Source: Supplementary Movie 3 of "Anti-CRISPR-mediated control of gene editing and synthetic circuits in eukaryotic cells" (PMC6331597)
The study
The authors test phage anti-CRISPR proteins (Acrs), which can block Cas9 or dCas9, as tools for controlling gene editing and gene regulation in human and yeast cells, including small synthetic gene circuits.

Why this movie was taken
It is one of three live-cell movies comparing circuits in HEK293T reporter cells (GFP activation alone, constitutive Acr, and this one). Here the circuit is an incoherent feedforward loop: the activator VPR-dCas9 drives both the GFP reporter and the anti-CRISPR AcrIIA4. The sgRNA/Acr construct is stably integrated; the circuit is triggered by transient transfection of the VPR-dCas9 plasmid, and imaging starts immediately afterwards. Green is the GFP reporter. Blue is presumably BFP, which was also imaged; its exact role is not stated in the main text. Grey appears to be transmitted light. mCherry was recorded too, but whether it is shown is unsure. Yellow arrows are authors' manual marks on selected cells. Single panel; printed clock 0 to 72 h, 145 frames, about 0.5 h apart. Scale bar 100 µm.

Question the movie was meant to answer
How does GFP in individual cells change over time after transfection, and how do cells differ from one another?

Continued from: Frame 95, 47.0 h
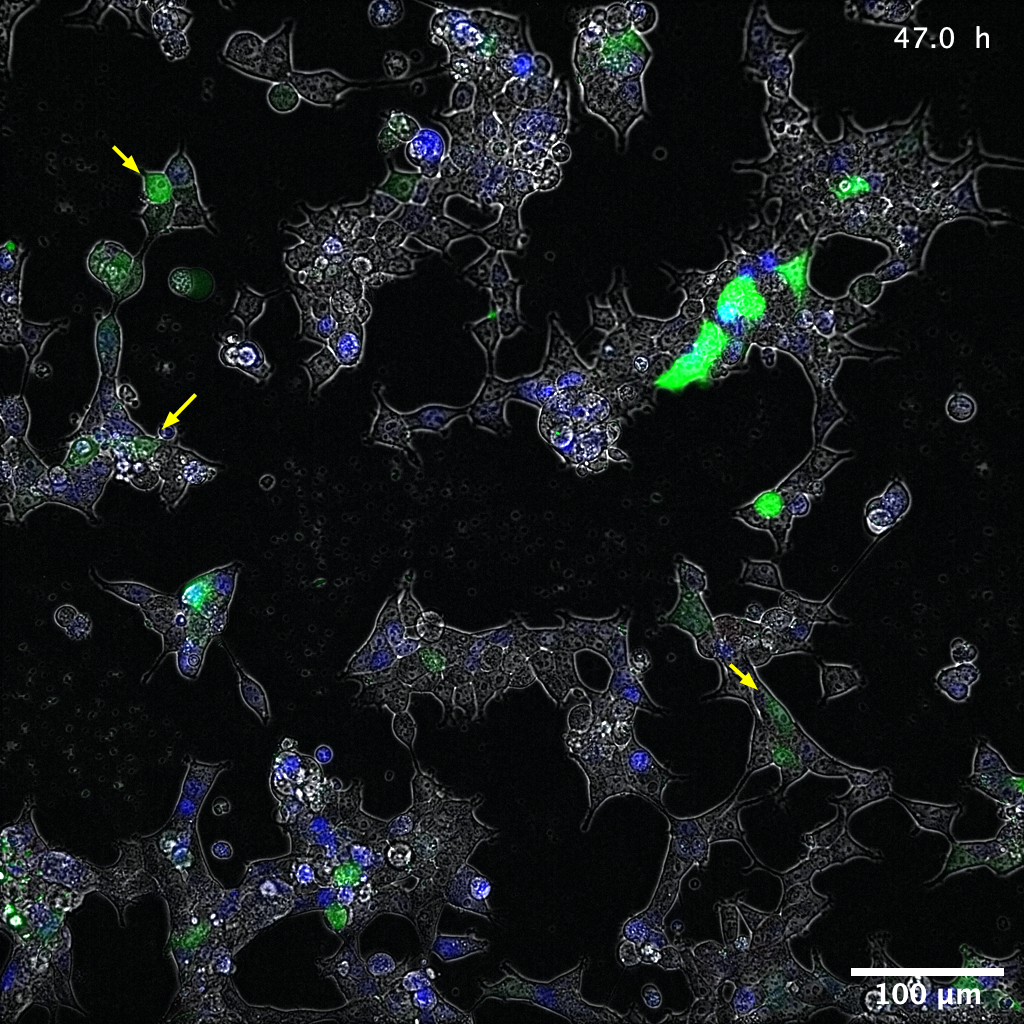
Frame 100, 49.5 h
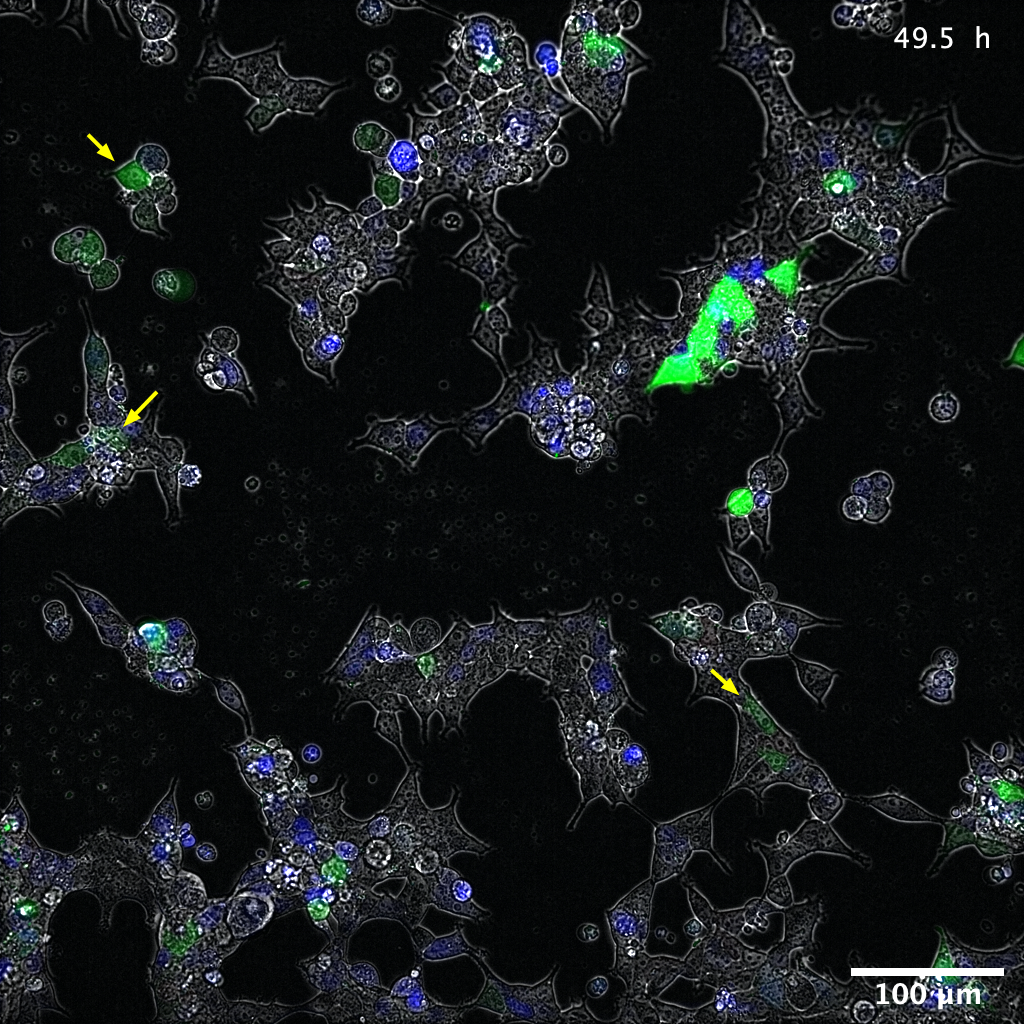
The circuit shows no clear new ignition or shared shut-off, but individual outputs are now falling. The strong cell in the island below the lower-left one, which carries both signals, loses about 40% of its GFP in these 2.5 h, and the late cell in the far-right island dips below its plateau. Both fall over hours while cells persist, which fits reduced synthesis with turnover; in the strong cell, contraction into a granular cluster makes damage an alternative.

In the small upper-left island, the marked cell stays GFP-positive as its neighbours round up. The swollen partner below loses its stalk-like link to the island underneath by 49.5 h, leaving a large and a smaller rounded body, both GFP-positive. Division is possible, but the smaller one may be a neighbour that retracted with the stalk.

The bright island below the lower-left one draws from a spread triangle into a rounded cluster, mostly after 48.5 h. Just below, a presumed-BFP-rich cell narrows and breaks into blebbed pieces from about 48.5 h, probably dying.

The bright, long-lived cells of the right-hand island remain off-scale and only change shape. The dim file near the lower right is nearly steady, consistent with low synthesis and slow GFP turnover, though not specifically with AcrIIA4.

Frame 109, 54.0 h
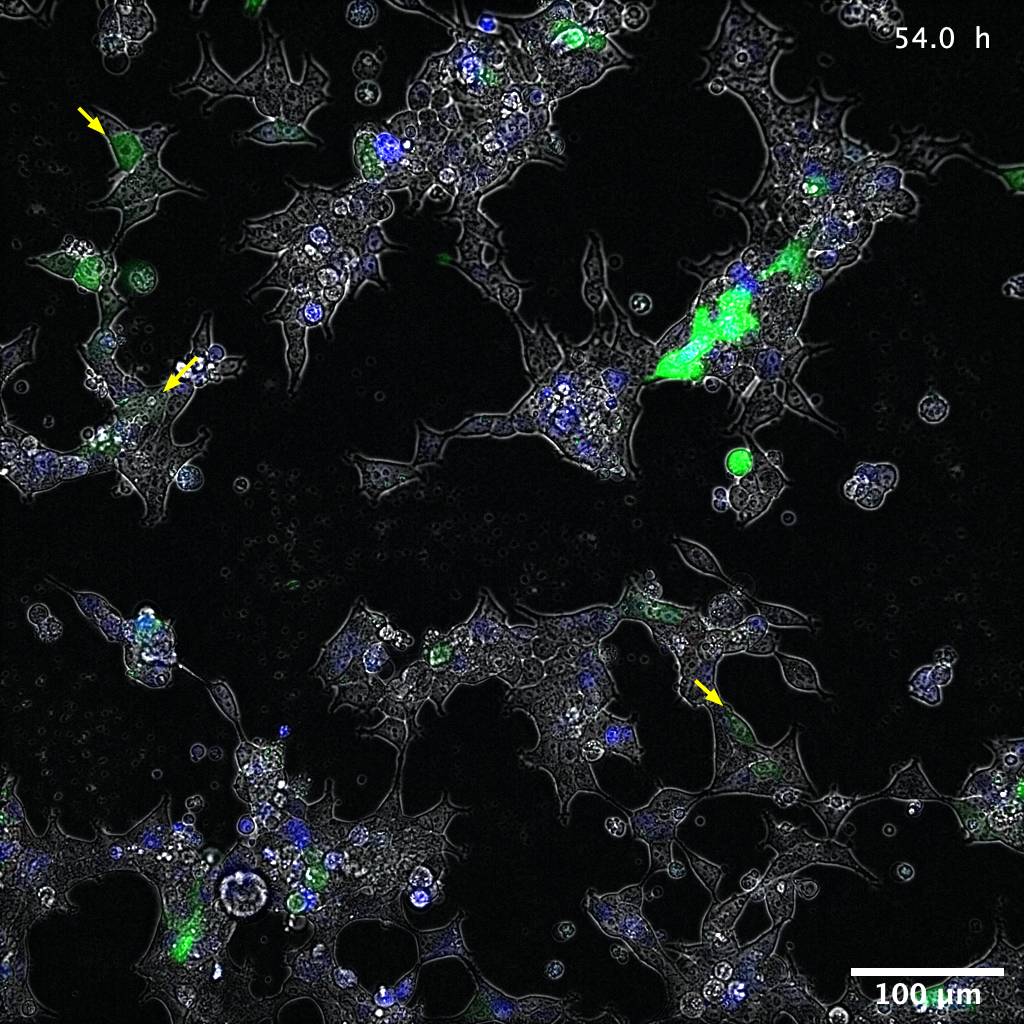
The circuit shows rises and falls side by side as contracted islands respread. Near the bottom left, a cell that had held weak GFP since before 49.5 h roughly triples its total signal by 54 h; its bright area and its brightness grow together, so late synthesis is likelier than a change in thickness. In contrast, the late cell in the far-right island falls by almost half, completing most of a rise-and-fall within 15 h of first lighting up. A pulse that brief fits AcrIIA4 catching up with the activator, though death or damage could also end it.

In the right-hand island, the smaller very bright cell above the saturated pair dims by about a sixth from 51 h without a visible split, which stretching or focus could explain. The pair itself remains off-scale.

The small upper-left island flattens, and its marked cell dims but stays clearly positive. The swollen partner below respreads and regains a link to the island underneath by 52.5 h, so its swelling was reversible rather than terminal.

The cell carrying both signals below the lower-left island loses nearly all its GFP by 54 h within a granular cluster, perhaps through damage. The round bright cell below the right-hand island stays round throughout, too long for an ordinary mitosis.

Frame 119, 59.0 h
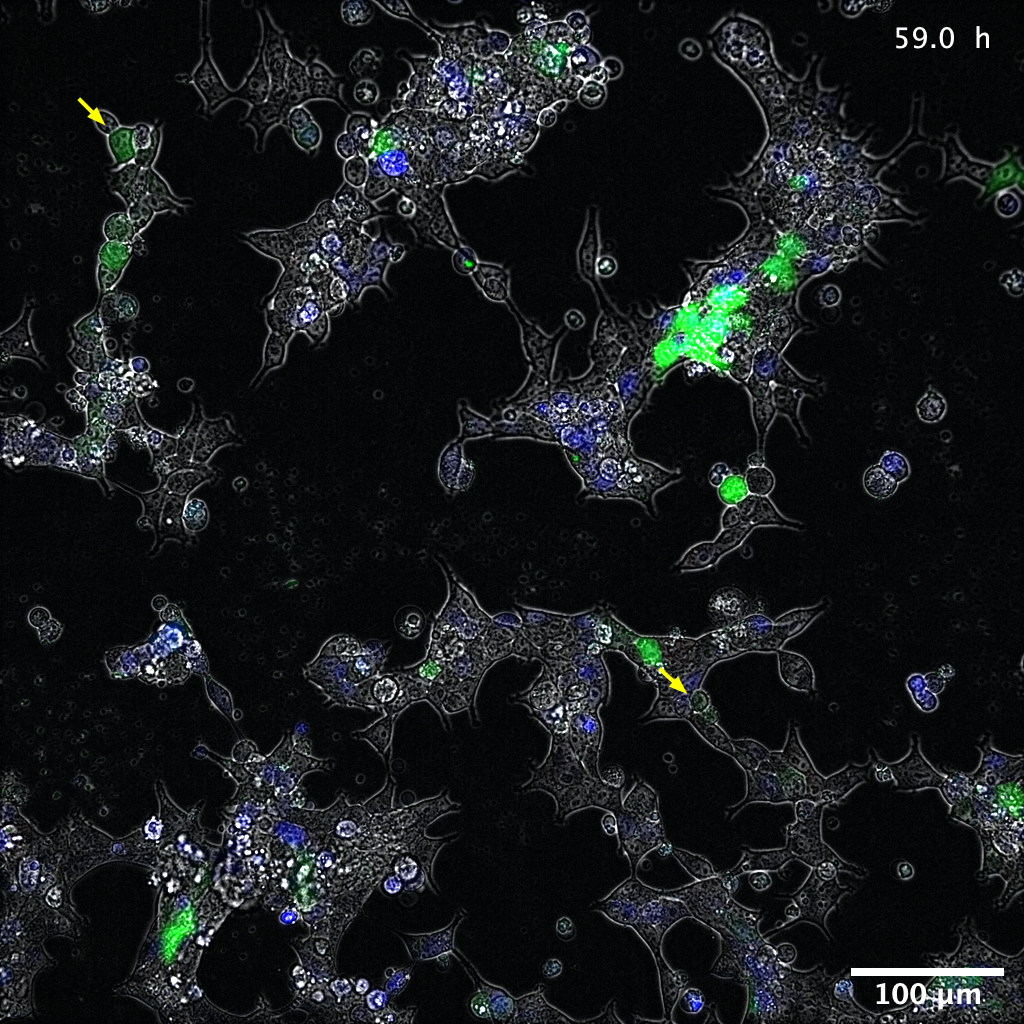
The circuit is still igniting in a few cells while weaker, older outputs fade, so there is no shared shut-off. On the bridge above the lower-right marked cell, a dim cell more than triples its total GFP between 54 and 58.5 h. In the large upper central island, a dim cell beside a round cell rich in presumed BFP roughly doubles by 59 h. Both cells also compact, but total signal rises with brightness, so concentration alone does not explain it. The bottom-left cell climbs and then levels off. Such late rises show that working activator persists in some cells beyond two days.

The marked cell near the lower right, barely positive, rounds at 58.5 h and is two small bodies at 59 h, so it divides again with little reporter left to share. In the lower-left island the marked cell loses its distinct GFP and its arrow is gone after 55 h. Such slow losses fit dilution with little new synthesis, whether from AcrIIA4 or from plasmid loss. The far-right late cell fades almost away.

The smaller bright cell above the saturated pair shows two adjacent rounded bodies of similar GFP by 58 to 59 h, probably daughters. The pair itself bunches into a lobed cluster, mostly still off-scale. The small upper-left island joins its neighbour below into one chain, its marked cell still moderately GFP-positive. Near the bottom left, a large vacuolated body breaks into granular remains, probably death.

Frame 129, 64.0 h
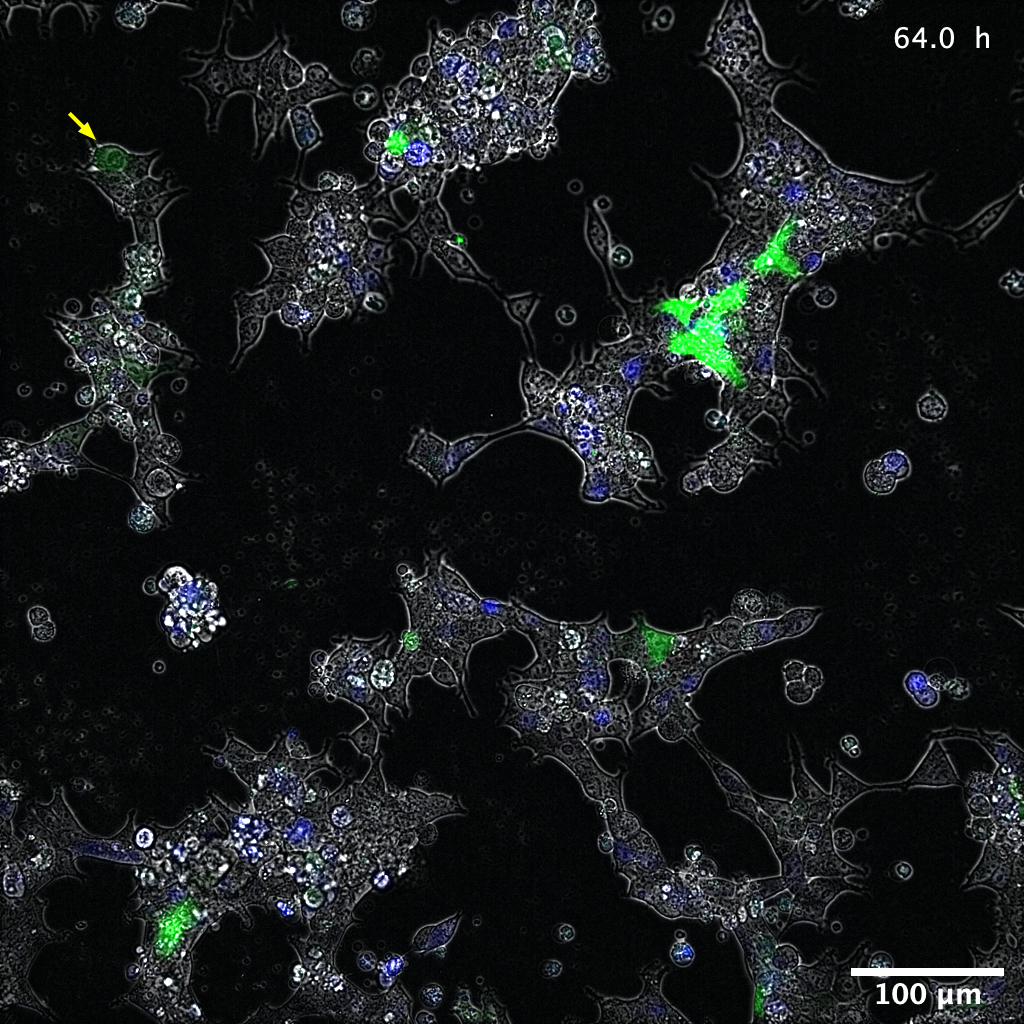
The circuit's surviving outputs diverge further, with late risers holding while death removes others. The central-island cell reaches its peak by about 61.5 h. The bridge cell flattens but keeps nearly the same total GFP, so its earlier rise was mainly new reporter and its lower brightness now is mainly thinning.

The round GFP-bright cell below the right-hand island is intact at 60 h and gone by 60.5 h, too abrupt for AcrIIA4 repression, so it probably ruptured or detached. In the small upper-left island, the bright partner below the marked cell loses most of its GFP in the same half hour and its region turns granular, again suggesting rupture, whereas the marked cell spreads and dims gradually, as thinning and dilution would predict. The marked cell near the lower right fades to background, its arrow gone after 61.5 h.

The two probable daughters above the saturated pair respread by 62.5 to 64 h and their combined GFP rises by about a quarter, so synthesis probably continued there. The pair stays off-scale.

The presumed-BFP-rich islet above the bottom-left island loses its stalk by 61.5 h, then contracts into a detached, blebbed cluster, probably apoptotic.

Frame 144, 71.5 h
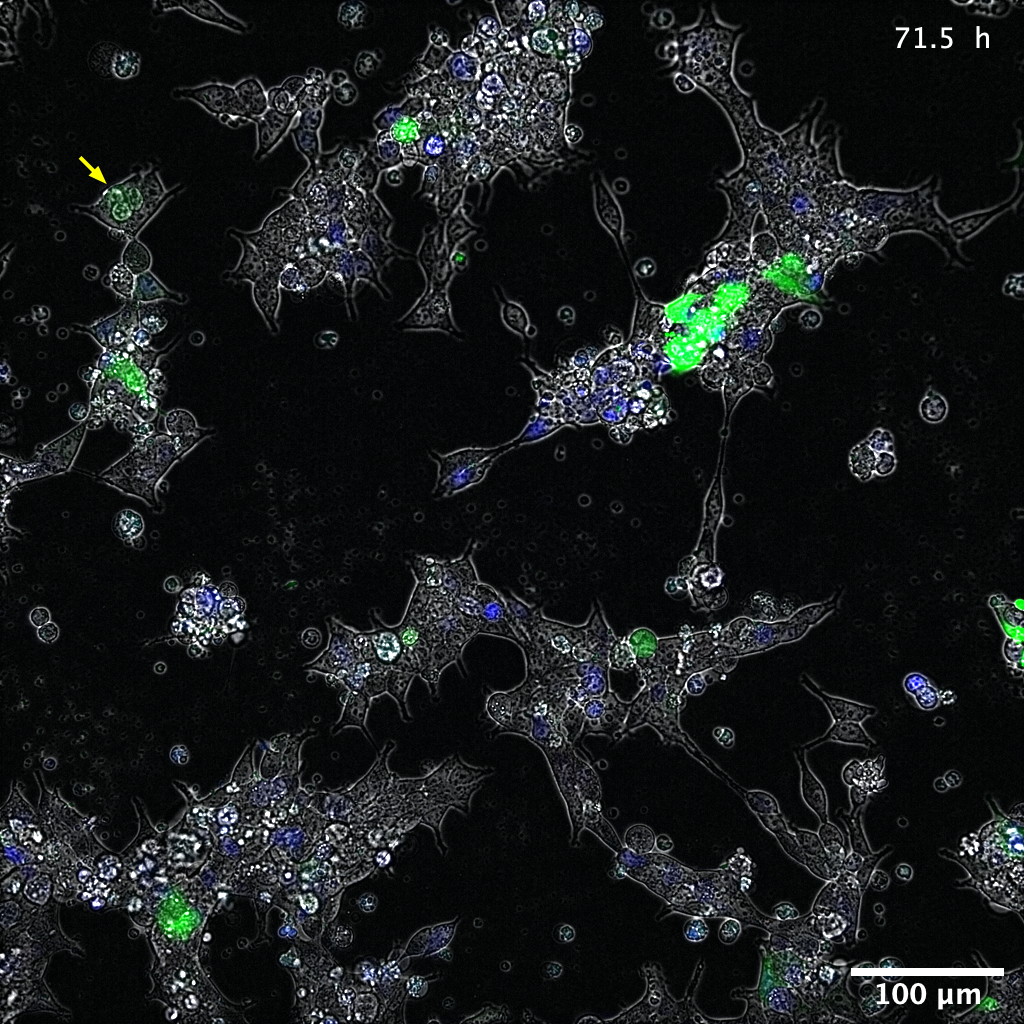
The circuit nears the end of imaging with cells still moving in opposite directions rather than a shared pulse. The probable daughters above the saturated pair lose about a quarter of their GFP between 66 and 71.5 h, and the bridge cell falls by about a third from 64 h, so late risers also decline. This fits reduced synthesis with turnover and dilution, but AcrIIA4 cannot be separated from plasmid loss, spreading or focus. In the island below the marked upper-left cell, by contrast, one cell climbs from almost nothing at 64 h to strong GFP by 71.5 h. The rise is several-fold and steady, so late ignition is likelier than contraction. The off-scale pair draws in its processes after three days, so GFP persists there whether or not synthesis continues.

The marked upper-left cell rounds up by 67 to 68.5 h and at 69 h becomes three or four rounded, dimly GFP-positive bodies, which persist to 71.5 h. An abnormal, multipolar division is probable, though blebbing or vacuolation could look similar. The bridge cell elongates, then rounds by 71.5 h, possibly before mitosis.

GFP-negative cells below the right-hand island crawl away on a lengthening tether, so motility continues among cells without visible reporter.

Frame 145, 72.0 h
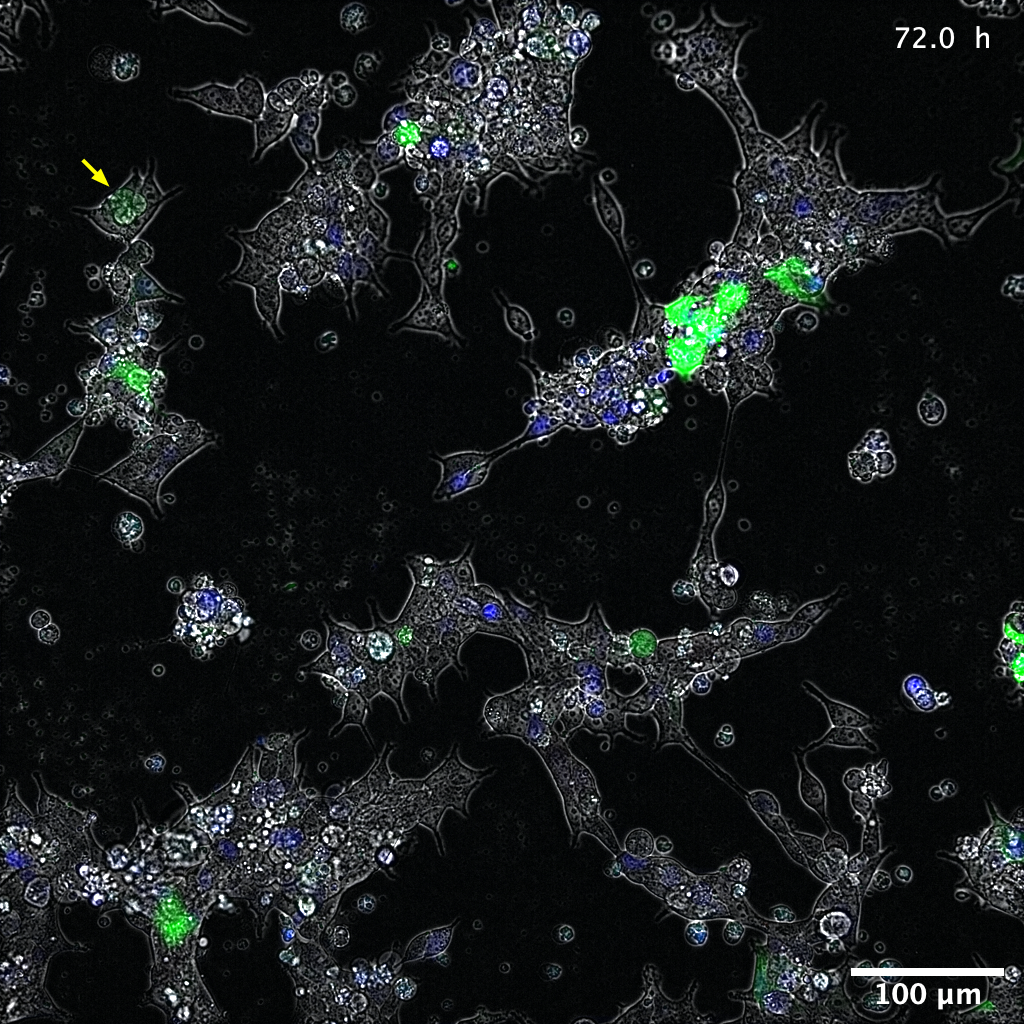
The circuit ends with its unequal outputs little changed over this last half hour, as expected if GFP is turned over and diluted over many hours. The saturated pair stays off-scale, the probable daughters above it keep moderate GFP, and the newly lit cell in the island below the marked upper-left cell remains bright. The marked upper-left cell is still a cluster of rounded, dimly GFP-positive bodies, as a multipolar division or severe vacuolation would leave. The bridge cell is still round without a split, leaving mitosis unproven. A GFP-negative cell in the cluster near the lower right rounds up more sharply, perhaps entering mitosis.

Over three days, cells switched on at different times, some after two days, and then faded, held, divided or died individually, probably reflecting plasmid dose and history. All nine marked cells rose and then declined, or were lost while declining. Slow fading is what AcrIIA4 feedback predicts, and the authors' movie without Acr shows widespread GFP that persists instead, so feedback probably contributes. In any single cell it still cannot be told apart from dilution or plasmid loss.

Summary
The transfected plasmid supplies VPR-dCas9, which should pair with the integrated sgRNA and switch on both GFP and its own inhibitor, AcrIIA4. Activation comes first and the brake can act only as AcrIIA4 accumulates, so each cell could give a pulse or a capped level. Cells were essentially GFP-negative at 0 h. The first convincing reporter appeared by about 7.5 h, and onset then stayed staggered, with strong climbers at 15–23 h and others to about 31 h. A few cells lit up or rose strongly much later, from about 40, 51, 55 and 64 h. In the tissue that stays in view, the GFP-positive area peaks near 28–32 h and falls by about 40% by 72 h. Divisions shared GFP between daughters, clearly at 24–25, 31, 35, 36 and 37.5 h. Many cells faded over 10–30 h, although shape changes also altered brightness. Several cells lost GFP within about half an hour (for example 31.5–32, 32–32.5, 33–33.5, 37–38 and 60–60.5 h), probably through rupture or detachment. A very bright group in the right-hand island stayed off-scale to 72 h.

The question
Individual cells show broad, unsynchronized pulses. All nine cells the authors marked rise, peak between about 22 and 37 h and then decline; the longest-followed falls to about a fifth of its peak by 60 h. These cells were chosen because they pulse, so they do not give the frequency. One unmarked cell rises from about 40 h, peaks near 47 h and is gone by 60 h. Other cells fade, hold or die, and the right-hand group stays saturated. Unequal plasmid dose probably explains much of this, as transient transfection gives a wide spread of copy number (PMC8257781).

The authors' other movies help with cause. Without Acr, the GFP-positive area climbs to about 22% by 48 h and is still about 20% at 72 h, against a peak near 3% here; with constitutive Acr it stays at or below about 0.2%. AcrIIA4 therefore probably caps output and contributes to the decline. This is one field per condition with unknown display scaling, so dilution, plasmid loss, death and spreading still cannot be excluded in any one cell.

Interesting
First, presumed BFP, absent at 0 h, later concentrates over nuclei in many cells with little GFP (27 and 38 h). It appears equally early and spreads as widely in the constitutive-Acr movie, where GFP is off, so it most likely marks expression of the transfected DNA. In the movie without Acr, most BFP-rich cells are GFP-positive by 32–36 h, though GFP bleed-through may add to that. Many BFP-rich, GFP-poor cells here are therefore probably transfected but braked. Here BFP area also keeps growing until about 48 h, after GFP area has peaked, which argues against plasmid loss as the first cause of decline. Identifying BFP's construct and staining single cells for AcrIIA4 and dCas9 would test this.

Second, the off-scale group keeps GFP for over two days, despite probable divisions. Continued synthesis through a weak brake is possible, as is a large inherited GFP store. I am confident of persistence only. A destabilised GFP, unsaturated exposure and AcrIIA4 measurement would separate these.

Third, cells and islands repeatedly contract, round or bleb, and some respread (45.5–47 h, 49.5–54 h) while others fragment, including GFP-poor cells. Rounded and granular cells also accumulate in the constitutive-Acr movie with almost no GFP, so reporter output is unlikely to be the cause; transfection or imaging stress is a guess. Untransfected and unilluminated controls with a caspase reporter would help.

